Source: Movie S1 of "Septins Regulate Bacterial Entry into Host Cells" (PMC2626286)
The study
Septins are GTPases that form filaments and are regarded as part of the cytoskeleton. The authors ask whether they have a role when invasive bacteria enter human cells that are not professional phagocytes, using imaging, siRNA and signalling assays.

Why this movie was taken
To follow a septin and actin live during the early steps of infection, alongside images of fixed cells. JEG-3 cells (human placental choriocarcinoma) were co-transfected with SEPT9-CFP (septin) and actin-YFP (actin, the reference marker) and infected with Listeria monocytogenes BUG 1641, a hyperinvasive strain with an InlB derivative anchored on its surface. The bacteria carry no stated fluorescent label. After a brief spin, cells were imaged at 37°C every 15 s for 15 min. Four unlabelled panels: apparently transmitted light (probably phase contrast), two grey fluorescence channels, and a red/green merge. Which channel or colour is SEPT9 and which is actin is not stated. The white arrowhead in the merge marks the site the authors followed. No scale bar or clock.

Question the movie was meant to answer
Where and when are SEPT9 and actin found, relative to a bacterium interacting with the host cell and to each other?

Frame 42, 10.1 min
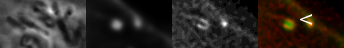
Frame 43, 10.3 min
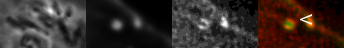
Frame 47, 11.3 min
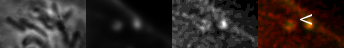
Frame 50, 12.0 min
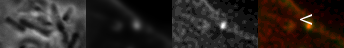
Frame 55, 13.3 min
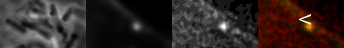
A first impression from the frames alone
The sleeve protein keeps its shape while the core inside it is lost. Seen in frames: the smoother core dims steadily from about 10 min, while the mottled outline is still clear at 11.1 and, as an open ring, at 11.6-11.8 min, when the core is down to about a fifth of its peak. The outline does not shrink or collapse inward as the core dims. Both are gone by about 13 min. Inference: the mottled protein is probably SEPT9, because CFP is usually the dimmer, noisier label and the smoother channel outlines the cortex as actin would. If so, septin is held by something other than the bulk actin, such as curved membrane, a lipid domain or its own filament lattice, and could act as a scaffold or diffusion barrier while actin depolymerises. Its loss about a minute later suggests a timed second step, such as phosphoinositide turnover or closure of the entry cup.

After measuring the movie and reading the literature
Septin collar outlasts most actin at one bacterium
At one of three fading spots in this movie, around a Listeria bacterium on a human cell, a septin collar faded in place about a minute after most of the actin beside it; the other two spots showed no such delay, so it is a single event.

The lag was tested at three disappearing sites in one cell and found at one. The experiments that would show its cause cannot be run on this movie.

When Listeria enters a human cell, actin gathers at the bacterial pole and septins form a collar beside it. The first reader saw a collar remain while the core dimmed. The noisy panel is stretched to full brightness in every frame, but its few grey levels let the counts be recovered, and the cytoplasm is then flat over time. On that scale the core reaches half loss at frame 44.9 and the collar at 49.2. The delay is 57-66 seconds for every aperture tried, and noise on a proportional signal never gave it in 4,000 simulations. At frames 46-48 the core is at 34% and the collar at 71%. The collar's bars do not move inward; the hollow fills in around frames 49-51.

The collar is very probably SEPT9, from the caption and the paper's red and green convention, although the panels are unlabelled.

Several results limit the reading. At the bottom site both proteins go together; at the lower site the septin-like signal goes slightly first. A delay like the one at the inner site would have been visible at both. Neither shows a resolved collar, one is near the crop edge and one is weak, so they may be different structures, but the delay is not a rule. Second, 19% of the actin is still present when the collar is at 45%, and this remnant becomes wide across the bacterium and narrow along it, as the collar does. Actin next to the septin may outlast the plug. The paper's cytochalasin result also ties septin accumulation to actin. The favoured explanation is therefore that the plug is dismantled first, then collar and adjacent actin. A change of height remains possible, since the spot's aspect ratio changes, though its mean width and phase sharpness do not. The rod is still visible after the collar goes, so bacterial shape alone does not hold septin. Lipid turnover, cup closure and a diffusion barrier are untested.

The paper reports the collar and its offset from actin and leaves kinetics for later; of its five figures, all viewed, only the fixed Fig. 2D shows this experiment. The other two movies have no septin label. No paper found gives this order of loss at an entry site; the vaccinia study shows septin leaving as actin polymerises. This is one well-measured event that deserves repeating with labelled channels and raw stacks.

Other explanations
1) Septin lattice or membrane holds the collar without actin and turns over slowly: about 30%. For: lag, in-place fading. Against: residual actin, its shape, cytochalasin result, no lag at two sites (though neither has a resolved collar). Membrane shape alone is not enough: the dark rod is still there after the collar has gone.
2) Height or focus, with plug and collar at different depths: about 15%. For: single plane; the smooth spot changes its aspect ratio and smooth cytoplasm dips around frames 43-47. Against: isotropic width 3.5-3.9 px throughout, no step in phase sharpness, neighbour stays bright.
3) Display scaling, nonlinear curve, noise or bleaching: about 5%. Against: counts recovered, null simulation fails, zero lag at the bottom site by the same method, outer site stays bright.
4) Swapped channels: about 5%, independent of the above; lag stays, roles reverse.

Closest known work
Nearest, opened: PMC2626286 (source). Same: septin collar beside actin, in this very movie. New: the measured order of loss at one site.
PMC5104955 (review, passages opened): septin collars at Listeria entry assemble in response to actin; diffusion-barrier idea; with CDT toxin, septin collars form after initial cortical actin depolymerisation. Differs: assembly, not loss at entry.
PMC6080921 (passages opened): live vaccinia, SEPT6 arrives about 4 min before actin nucleation and leaves as actin polymerises. Differs: opposite relation, virus egress.
PMC6175387 (passages opened): septins in Salmonella invasion ruffles; no septin loss timing seen.
PMC10281262, PMC8302635 (abstracts only): septin curvature sensing in vitro. Fc-receptor phagosome and macropinosome septin papers, cited in the review, were not opened and could contain related timing.

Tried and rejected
Per-frame scaling as the cause: real artefact, corrected, lag stays. Aperture and drift: lag 57-66 s in all six choices. Bleaching, focus step, cross-talk subtraction: not enough. Nonlinear display: zero lag at the bottom site. General rule: rejected, two of three sites exclude a 4.3-frame lag. 'Spot shape unchanged', my first statement, was too strong: the isotropic width is constant but the aspect ratio changes. Collar legs lengthening as actin falls: not supported by numbers. Different arrival: 29.3 against 29.6, SD 1.4 frames, indistinguishable.

